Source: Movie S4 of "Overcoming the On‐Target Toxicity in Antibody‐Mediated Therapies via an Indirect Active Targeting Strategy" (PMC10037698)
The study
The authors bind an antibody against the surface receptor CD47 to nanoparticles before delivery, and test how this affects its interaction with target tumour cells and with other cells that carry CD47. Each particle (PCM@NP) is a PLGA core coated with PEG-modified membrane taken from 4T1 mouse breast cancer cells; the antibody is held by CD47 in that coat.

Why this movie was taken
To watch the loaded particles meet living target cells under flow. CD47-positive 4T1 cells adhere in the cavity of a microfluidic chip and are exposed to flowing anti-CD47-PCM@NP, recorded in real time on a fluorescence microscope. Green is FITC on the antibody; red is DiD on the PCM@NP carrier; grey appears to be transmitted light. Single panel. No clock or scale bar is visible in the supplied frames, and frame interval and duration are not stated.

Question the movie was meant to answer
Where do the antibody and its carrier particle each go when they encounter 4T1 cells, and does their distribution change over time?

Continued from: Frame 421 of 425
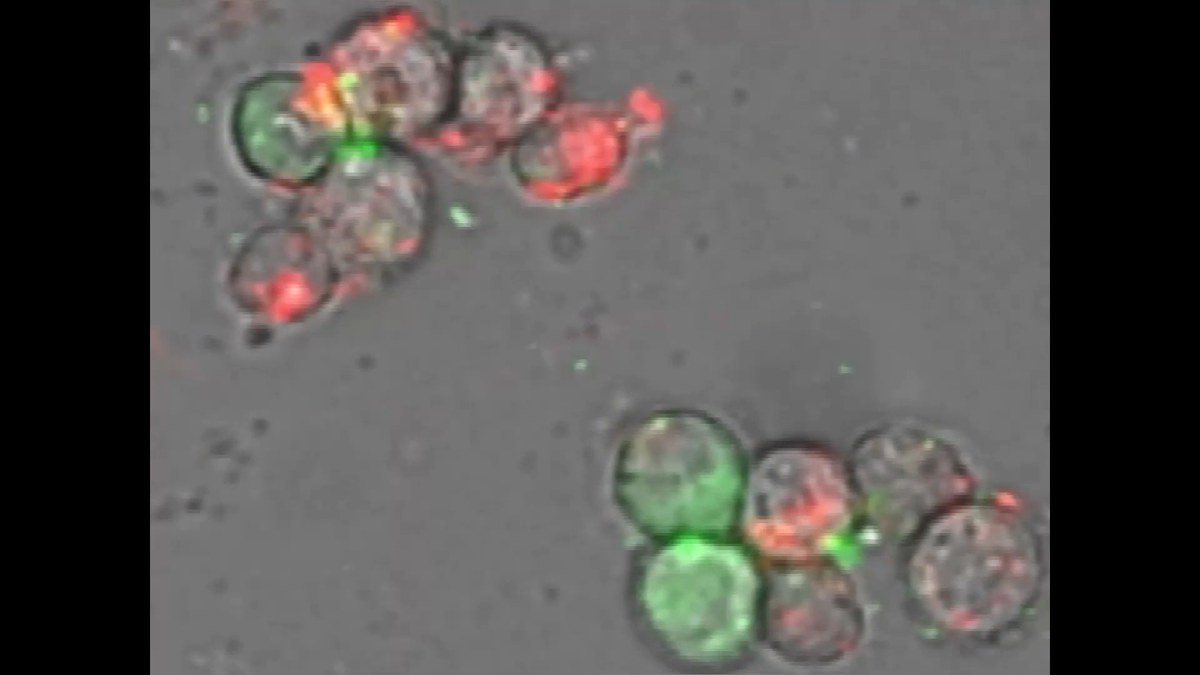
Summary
CD47 on the particle coat holds the antibody reversibly, and CD47 on 4T1 cells offers it a second home. By frame 76 the cells had already met the material: antibody (FITC) lay across several cells and at their contacts, while carrier (DiD) formed compact patches, with clear overlap at one upper-cluster contact. Between 76 and 122 one small cell lost a FITC tuft, then a spot bearing both labels. Passing FITC bodies, as at 172, left no lasting deposit. At 268, DiD registered on most cells in a single step, but it also brightened on chip debris while FITC dropped everywhere, so a change in recording or display is likelier than a binding wave. Afterwards DiD bodies touched cell edges for one to three views and left (268–296, 330–346, 371, 388). Most large patches stayed put through 421, whether on the surface or inside. From 288 to 413 the two strongly FITC-positive cells slowly brightened. An FITC spot beside the overlapping contact at 421 is unconfirmed as capture.

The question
Partly. Antibody and carrier are unevenly distributed: FITC dominates two lower-cluster neighbours and several contacts, DiD dominates patches on other cells, and they overlap at one contact (76, 172, 363, 421). Most deposits persist, and the step at 268 has no clear biological cause. First contact is missing, and no frame shows antibody leaving a particle for a cell: FITC at the overlap dimmed by about a sixth by 172 while DiD held, but FITC around it dimmed too. The companion movies help. CD47-null 4T1 cells given the same particles show almost no FITC and only passing DiD, which argues for CD47-dependent retention and against simple autofluorescence, if display settings are comparable. Free antibody alone coats wild-type 4T1 cells with FITC that rises about sixfold, and FITC bodies drift there without any carrier. So antibody shed before reaching the cells could produce the same pattern as transfer on contact. Uptake is unresolved.

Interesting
First, two neighbouring 4T1 cells stay strongly FITC-positive but DiD-poor. They may carry more accessible CD47, or be damaged and stain nonspecifically. The difference is clear, its cause uncertain. Viability dye, independent CD47 staining, unlabelled cells and a FITC isotype control would help.

Second, FITC persists at cell contacts, often without matching DiD. Antibody might crosslink CD47 between membranes, as some anti-CD47 antibodies do between red cells (PMC12302720), or sheltered crevices might trap complexes. The CD47-null movie also holds a faint FITC patch at one contact, so some trapping may need no CD47 on the cells. Persistence is clear, the mechanism a guess. Compare Fab with whole antibody on knockout and wild-type cells, with confocal sections.

Third, the two FITC-positive cells gain about 11 to 20% FITC between 288 and 413, while the brightest upper-cluster contact stays flat. Antibody may be accumulating slowly, as it does in the free-antibody movie, or entering leaky cells; a focus change is also possible. Confidence is moderate for the rise, low for its cause. Fixed-exposure confocal recording from first contact, with surface FITC quenched at the end and a free-antibody control at matched dose, could separate these.

